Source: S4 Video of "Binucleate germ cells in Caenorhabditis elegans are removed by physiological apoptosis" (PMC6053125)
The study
The authors film germ cells in the gonads of live, anaesthetised adult C. elegans and examine the cell biology of cells that undergo apoptosis. The germline is a syncytium: each germ "cell" is a compartment that opens through a ring channel into a shared central cytoplasm, the core.

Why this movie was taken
It looks at mitochondria in a klc-1(ok2609) null mutant, which lacks a kinesin light chain (kinesin is a microtubule motor). Green is COX-4::GFP, in mitochondria; red is a plasma membrane reporter (mCherry::PH), imaged only every third timepoint to limit bleaching. Single panel, around the bend (loop) of one gonad arm. Labels in the first frame mark the core, the direction of flow (white arrows) and, with an x, the germ cell to follow, which the authors identify as apoptotic. The printed clock, in minutes, runs from 00' to 28'. Many frames are repeats; no scale bar is visible in the frames supplied.

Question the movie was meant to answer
What happens over time to the marked cell and its mitochondria when KLC-1 is missing?

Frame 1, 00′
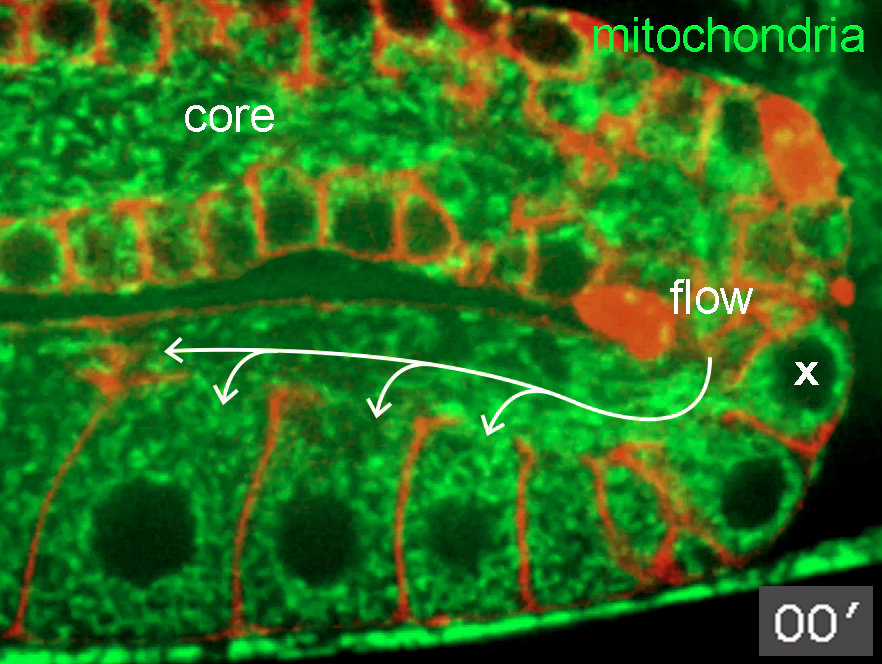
The germline here is a shared-cytoplasm production line. In the distal arm, small meiotic germ cells line the core, their membranes marked by mCherry::PH and their nuclei dark because COX-4::GFP labels only mitochondria. Round the bend, cytoplasm streams from the core into a row of enlarging oocytes, whose core-facing ends are still open. In normal adult gonads, about half of the germ cells die by apoptosis around this region. They are thought to act as nurse cells, giving up their contents before the somatic sheath engulfs them.

The experiment asks whether a dying cell can still send its mitochondria to the core without kinesin light chain, which helps couple kinesin-1 to cargo.

The mutant germline has filled the core and oocytes with mitochondria, so losing KLC-1 does not prevent general supply, which bulk flow could provide. The marked cell, at the outer curve of the bend, still has a round nucleus and a dense rim of mitochondria, much like its neighbour; nothing in its shape yet betrays apoptosis. Its membrane seems incomplete on the core side, so it is probably still connected, though one optical section cannot prove this. Nearby compact bodies packed with membrane marker and nearly devoid of COX-4::GFP are probably earlier corpses or engulfing sheath.

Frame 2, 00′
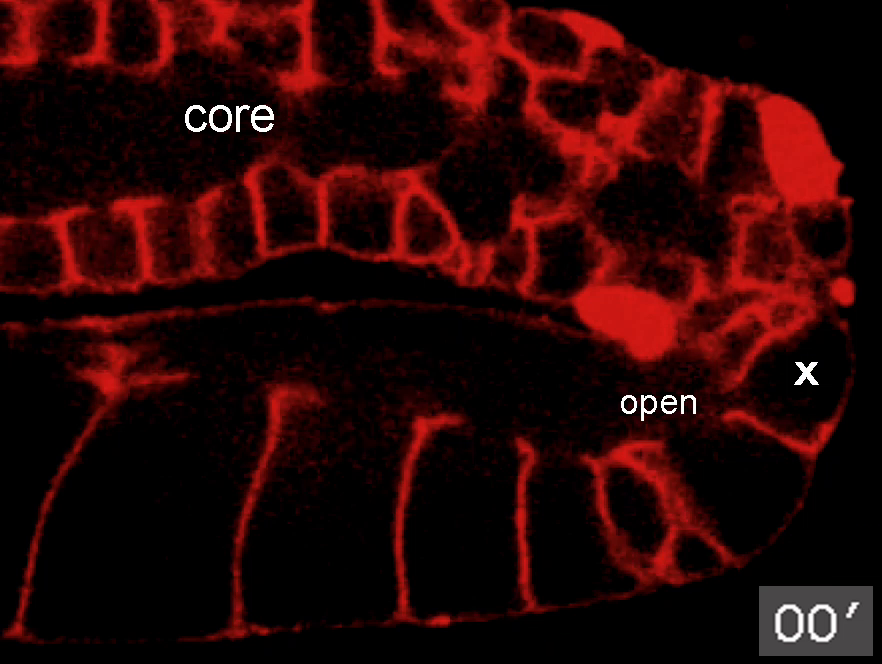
The clock has not moved, so the cell has not changed; with mitochondria hidden, the membrane reporter shows how it is connected. The marked cell is still part of the syncytium: its two side walls converge toward the core but stop short of each other, leaving a gap that the authors label "open". This strengthens the earlier tentative reading of an incomplete core-side membrane. The gap is narrower than the cell body, as expected of a ring channel, which in this germline is known to be held by an actomyosin-rich rim. Mitochondria therefore have a physical route out, whether carried by motors or by bulk flow. If the channel later closes, whatever remains inside will be trapped.

The oocyte partitions also end freely at the core, so their supply route is open too. The compact bodies are filled with mCherry::PH rather than outlined by it, which fits collapsed or partly digested corpses better than a thin layer of sheath.

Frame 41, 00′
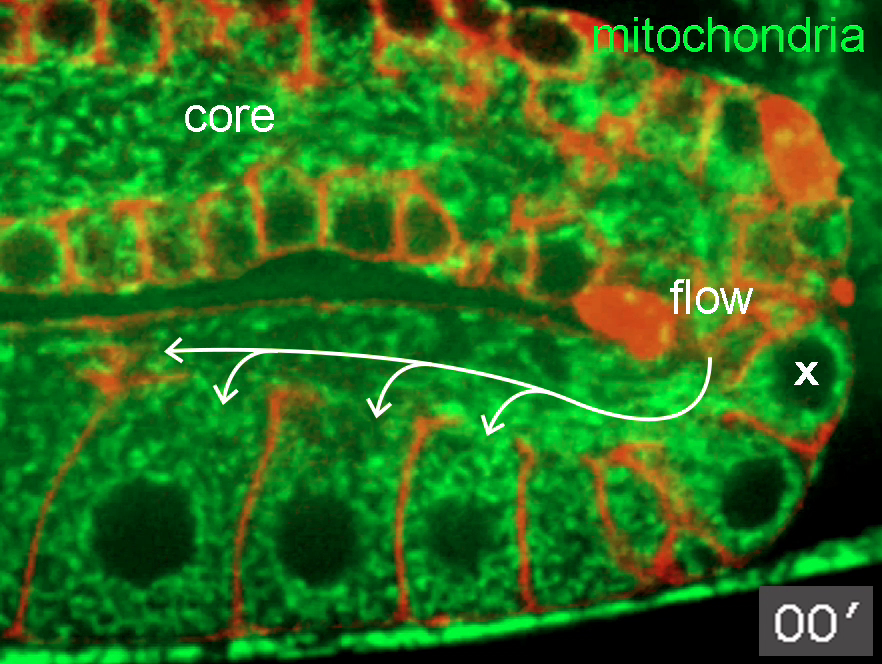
No biological time has passed, so the marked cell has not changed. Restoring COX-4::GFP over the same membranes shows what its open channel connects: mitochondria ring its nucleus and appear to continue through the core-side gap into the mitochondria-rich core. The starting state is therefore a cell that still holds its mitochondria and has a way to lose them. The large nucleus leaves them only a thin shell of cytoplasm, so later loss or clumping should be easy to see.

The authors' arrows place the cell's mouth beside the stream feeding the oocytes. My earlier mention of streaming rests on those arrows, since no movement has been seen yet. Mitochondria leaving the channel could be swept away by this flow, but kinesin might still be needed to bring them to it. The compact body beside the stream holds only a few faint COX-4::GFP spots, which would fit a corpse that lost most of its mitochondria before or after engulfment.

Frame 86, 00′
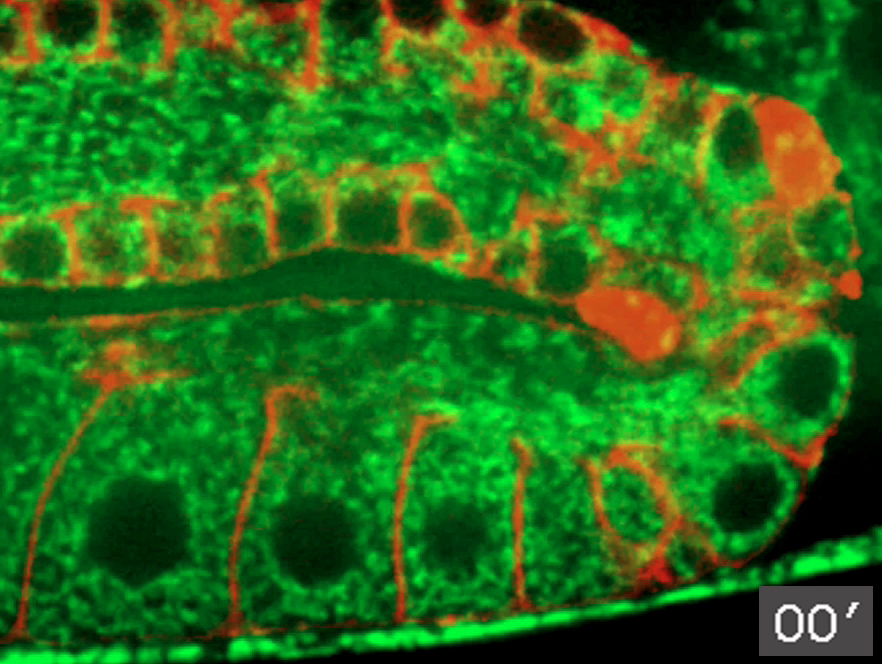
The germline is now moving mitochondria while its cell architecture holds still. The clock still reads 00′, but this is a new timepoint, probably less than a minute later. The COX-4::GFP texture in the core and along the stream toward the oocytes has rearranged, while the oocyte partitions and nuclei have barely shifted. The shared cytoplasm is therefore mobile without KLC-1, though one step this large does not let me follow individual mitochondria or confirm the arrowed direction. Bulk flow, known in this germline to be actomyosin-dependent, could explain this, as could other motors.

The marked cell shows no net change: its nucleus is round, its mitochondrial rim persists and its side walls still leave the gap to the core. Any export so far is too small to see.

A small membrane-bounded compartment containing mitochondria is clearer beside the compact body near the stream. A slight focus shift could have revealed it, so I would not call it a new cell or an engulfment step.

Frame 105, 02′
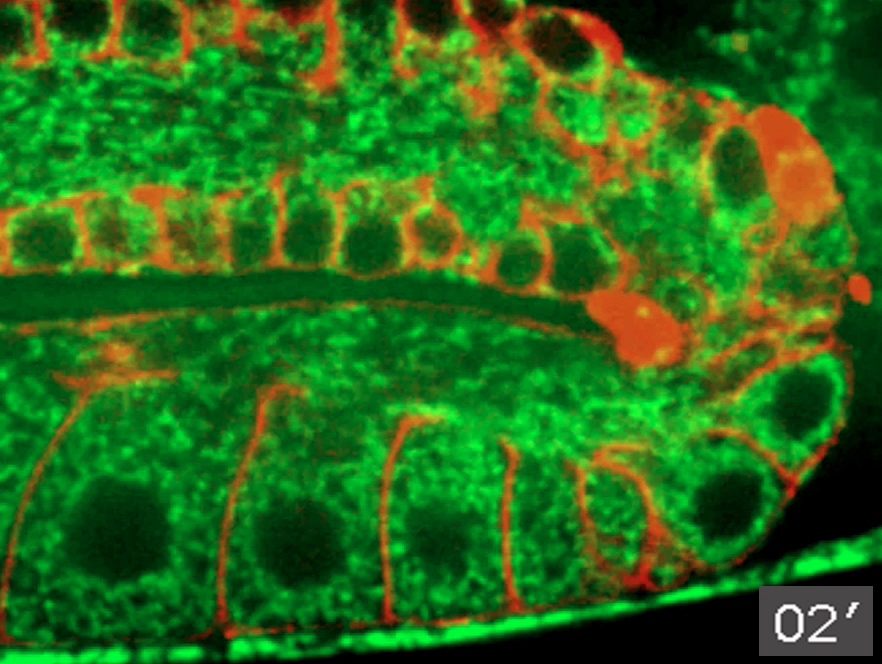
The germ line has shifted around the bend in about two minutes, in the direction of the authors' arrows. Distal germ cells have edged toward the loop, the marked cell and its neighbour have moved along the outer curve, and oocyte partitions and nuclei have moved away from it, while the body wall stayed nearly still. This is slippage of the gonad within the animal, probably from sheath contraction or a relaxing posture, because it seems too fast for ordinary germ cell progression.

The shared cytoplasm streams faster than this slippage. Core mitochondria advance toward the bend about three times as fast as the germ cells lining them, and beyond the bend they travel away along the oocyte mouths while the oocytes' basal cytoplasm hardly moves. The arrowed flow is therefore real and does not need KLC-1.

The marked cell rides along without clear progress toward death. Its nucleus stays round, mitochondria still surround it, and its side walls still leave a core-side gap. That gap may look slightly tighter, but the tissue shift could produce this. Two minutes with an open channel have not visibly emptied it, too short a time to call export defective.

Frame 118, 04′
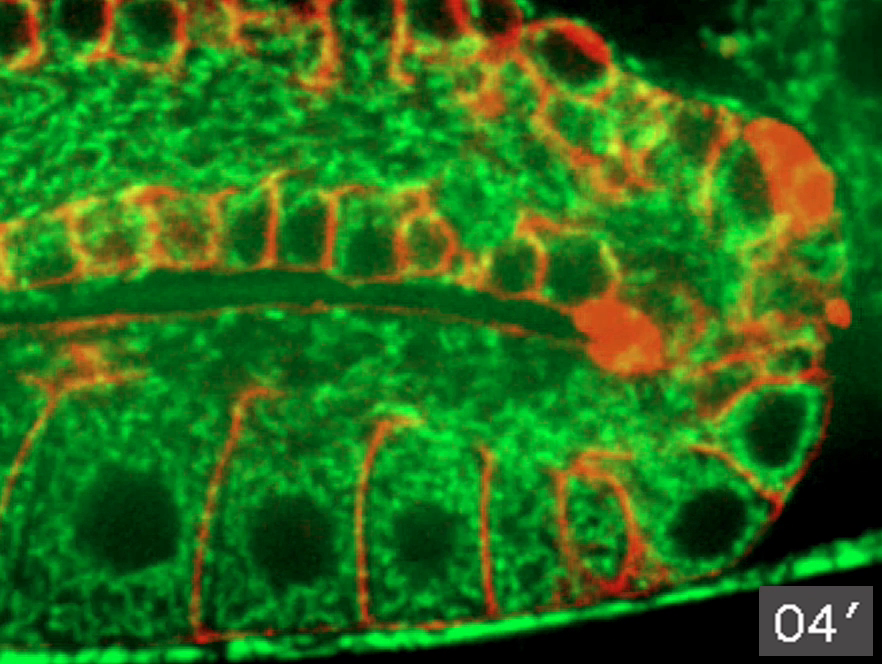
The marked cell is still holding its mitochondria and remains apparently connected to the core about four minutes in. Its nucleus is round to slightly oval and ringed by a continuous COX-4::GFP rim. Its side walls still stop short of each other, and mitochondrial signal runs through that gap, so the slight tightening I suspected has not progressed. There is no shrinkage or sealing yet, and any export is below what I can see.

The gonad keeps shifting, carrying the marked cell and oocytes along the arrowed direction. However, the inner distal germ cells move slightly away from the bend, against the arrows, so my slippage reading was too simple: the whole loop is probably shifting and deforming, perhaps through sheath contraction.

The small compartment beside the compact body near the stream has faded from view. A focus change is likelier than rapid digestion, so its loss is not evidence of corpse clearance.

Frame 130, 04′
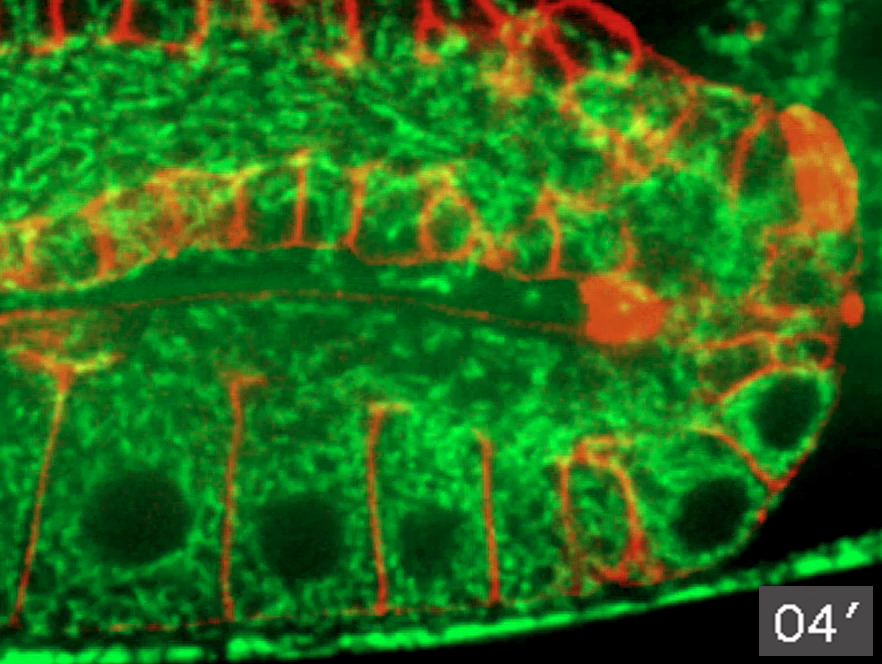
The marked cell has still not visibly begun to empty or close while the gonad around it rocks. The bend and distal cells first draw back, then swing outward past their starting position, and the inner distal germ cells, which had been moving away from the bend, now move toward it. This reversal fits intermittent sheath contraction or slight movement of the animal better than steady germ cell advance, so my first "slippage in the arrowed direction" reading was one phase of a back-and-forth motion.

The marked cell keeps its large nucleus, dense COX-4::GFP rim and core-side gap. It looks more tapered toward the core, with mitochondria filling the neck, but rocking could stretch or tilt it, so I would not call this export.

The compact body near the stream becomes blunter without shrinking. As the inner distal cells also show less of their nuclei, a changed optical plane is likelier than corpse digestion.

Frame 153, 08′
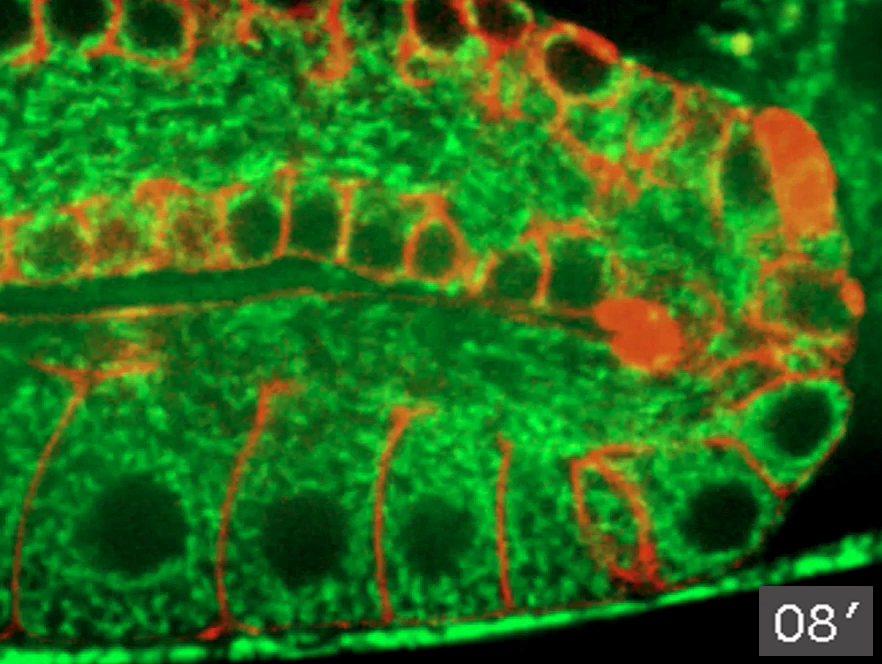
The marked cell still holds its mitochondria and an apparent opening at eight minutes, so neither emptying nor sealing has visibly begun. Its nucleus remains round inside a dense COX-4::GFP rim, and mitochondria still fill the tapered neck between side walls that stop short of each other. About two and a half more minutes with an exit available have produced no obvious loss, which is compatible with slow export without KLC-1, or with a death program still at an early stage; without a wild-type comparison, I cannot tell which.

The surrounding gonad keeps deforming. Oocyte partitions bend so that their core-facing ends shift toward the bend, against the arrowed flow, while their bases stay nearly fixed. The bending waxes and wanes, fitting shear from sheath contraction better than growth.

The compact body near the stream becomes notched, and a small membrane-bounded compartment containing mitochondria is visible beside it again. If it is the one that faded earlier, its return supports a focus change over digestion.

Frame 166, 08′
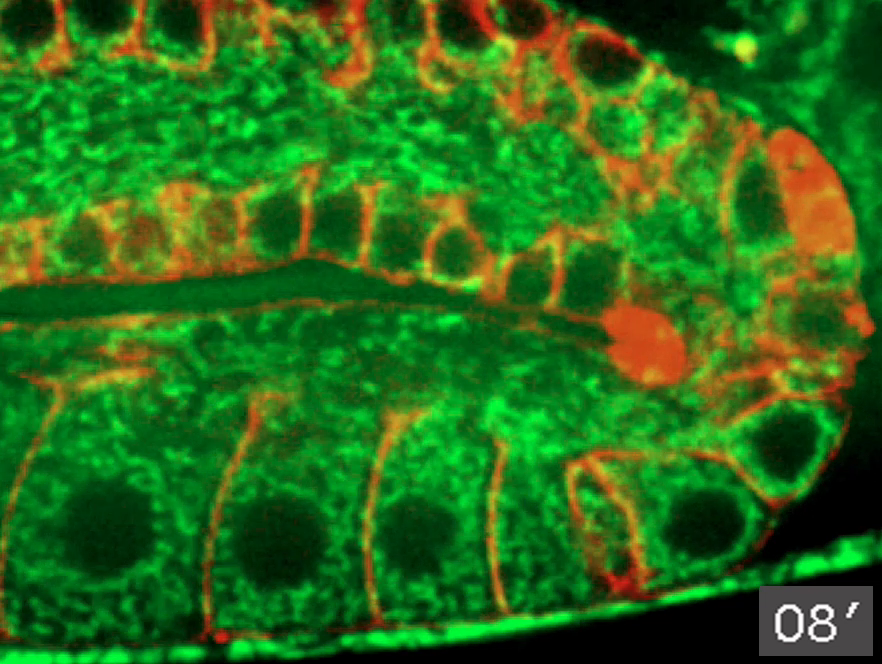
The marked cell is still connected, as far as this section shows, and still loaded with mitochondria. COX-4::GFP rings its round nucleus and reaches into the core-side neck. The mouth between its side walls keeps about the same width even though the cell is being displaced and tilted, so the channel is not yet closing.

The main change is mechanical: the loop swings back in the arrowed direction, mostly late in this interval. Distal germ cells edge toward the bend, the marked cell moves along the outer curve, and the oocytes draw away from it. This time the older oocytes' partition bases slide too, while the partition nearest the bend moves least, so the proximal row is stretching as well as shifting. Intermittent sheath contraction probably drives this. Such strain could also help mix the shared cytoplasm, though that is a guess.

The compact body near the stream loses its notch and becomes rounder, while the adjacent small compartment fades again. These reversals fit changing focus or deformation better than corpse digestion.

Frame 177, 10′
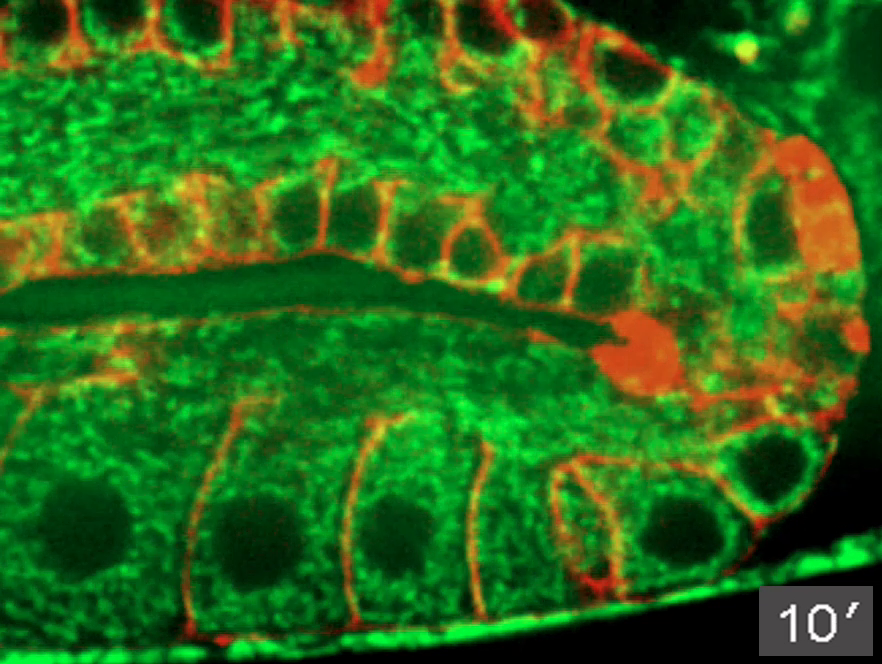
The marked cell's outlet may be starting to narrow at ten minutes, with its mitochondria still inside. Its side walls now stand about a quarter to a third closer at the core side than at eight minutes, although the gap is not closed and mitochondrial signal still continues into the neck. The nucleus remains round within a dense COX-4::GFP rim. A tilted section through the ring channel could also bring the walls together, so this needs to persist before I call it constriction. Without KLC-1, the cell has kept visible mitochondria beside an open exit, but slow export or an early stage of death both remain possible.

The loop continues shifting in the arrowed direction. Distal germ cells move toward the bend, while the marked cell and the oocytes move away from it. All the oocyte partitions now slide, including the one nearest the bend, so the row mainly translates rather than stretches, probably under sheath contraction.

The compact body near the stream becomes notched again where the space between the gonad arms meets it. This recurring shape supports deformation or focus over progressive digestion.

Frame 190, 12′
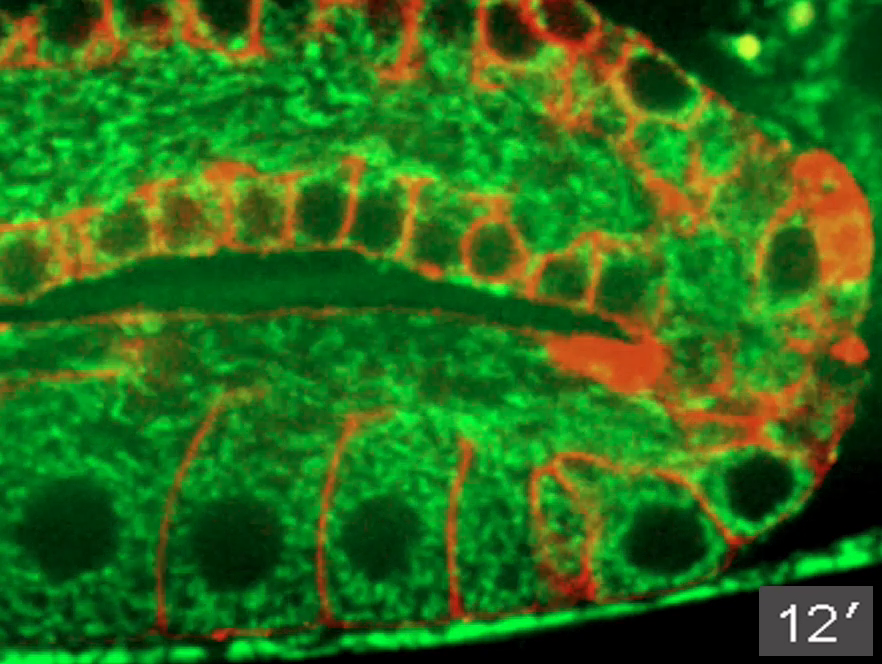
The marked cell is closing its outlet while its mitochondria are still inside. At twelve minutes the gap between its core-side walls is less than half what it was at ten, and mCherry::PH draws together over the core side as the cell body becomes rounder and less tapered. The narrowing has now run in one direction across two successive intervals, so constriction of the ring channel is likelier than a passing tilt, though the cell is still shifting and a slit remains. COX-4::GFP still makes a dense rim around a round nucleus with no clear loss.

The loop keeps sliding along the arrows in uneven steps: distal germ cells advance toward the bend, while the marked cell and oocytes move away. Continuing this way since about eight minutes, it now looks like sustained slippage more than rocking, perhaps driven by sheath tension.

The compact body near the stream stretches toward the oocytes, along the seam between the oppositely moving arms. Shear or a changed section explains this better than digestion.

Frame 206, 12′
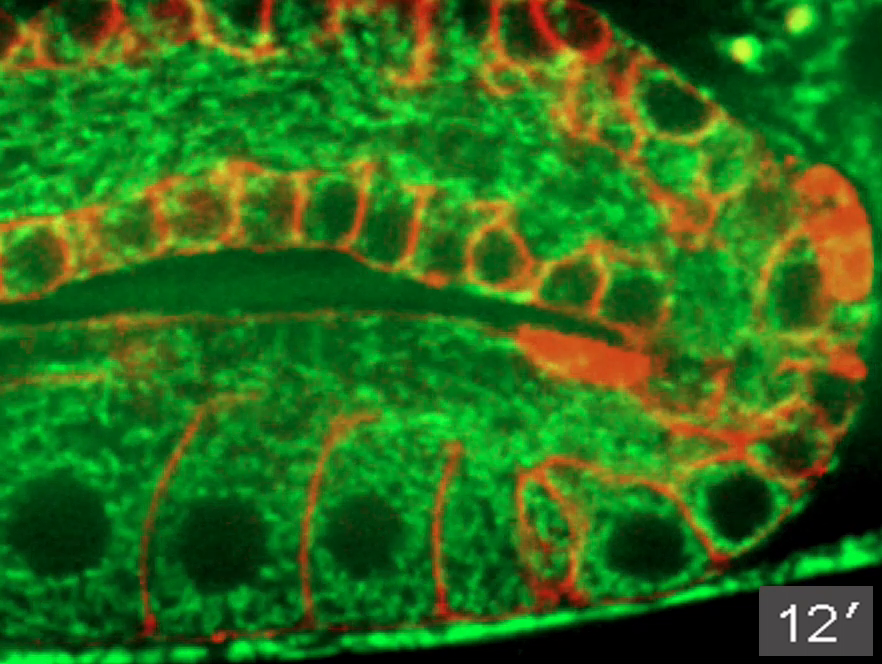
The marked cell is still loaded with mitochondria while its outlet stays hard to find. COX-4::GFP rings a round nucleus with no clear loss or clumping, and mCherry::PH now runs along most of the core-facing side, leaving at most a narrow gap toward the stream. Unlike the earlier tightenings, this one has not relaxed, so real narrowing of the ring channel is more plausible, though a tilted section could still hide an opening.

The gonad holds almost still, then slips in one quick step along the arrows, carrying the marked cell and oocytes away from the bend. During that step a membrane-bounded compartment with little COX-4::GFP becomes clear beside the marked cell. It probably moved into the optical plane and could be a cell that has already lost its mitochondria or a corpse.

The compact body slides the same way and becomes sleeker, which fits shear or a changed section better than digestion.

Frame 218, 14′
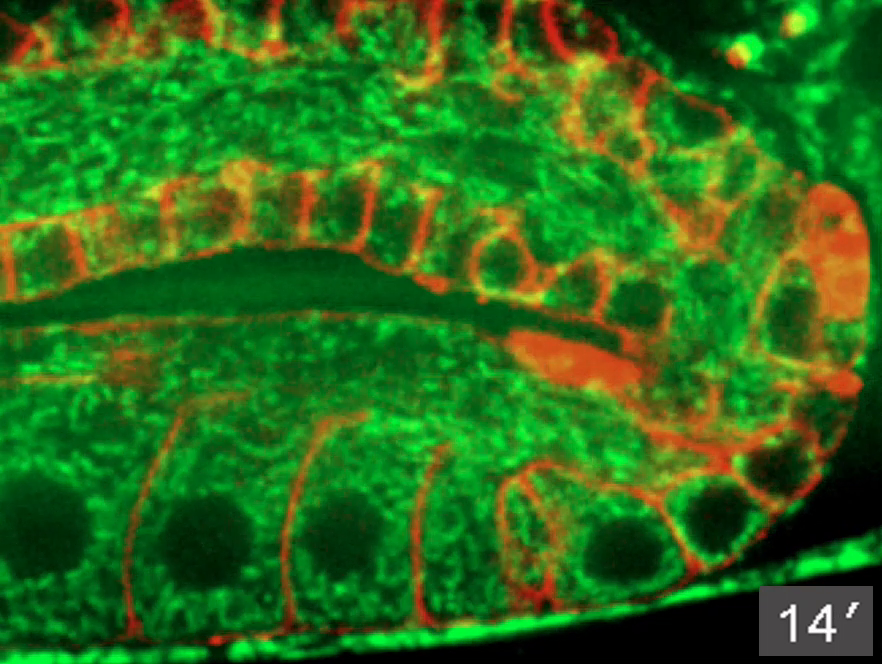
The marked cell is getting smaller behind a channel that now looks closed or nearly so, with mitochondria still inside. Its profile has lost about a sixth since ten minutes while its nucleus keeps its size, so the layer of cytoplasm is thinning; a mere change of section should have altered the nucleus too. In wild-type gonads germ cells constrict their bridges and shrink before forming corpses (PMC11376560), so this is probably an early step of death. COX-4::GFP remains around the round nucleus, densest toward the stream, while mCherry::PH follows almost the whole core-facing side without an obvious gap. If the ring has constricted, it has done so before the mitochondria left.

Beside it, the poorly labelled compartment sharpens into a cell with a large dark nucleus, little rim and one COX-4::GFP patch at its core-facing corner. This argues against my suggestion of a collapsed corpse; it could be a cell that has lost most of its mitochondria, but its history was out of view.

The loop keeps slipping along the arrows in small steps, and the core mitochondria rearrange, so the shared cytoplasm remains mobile.

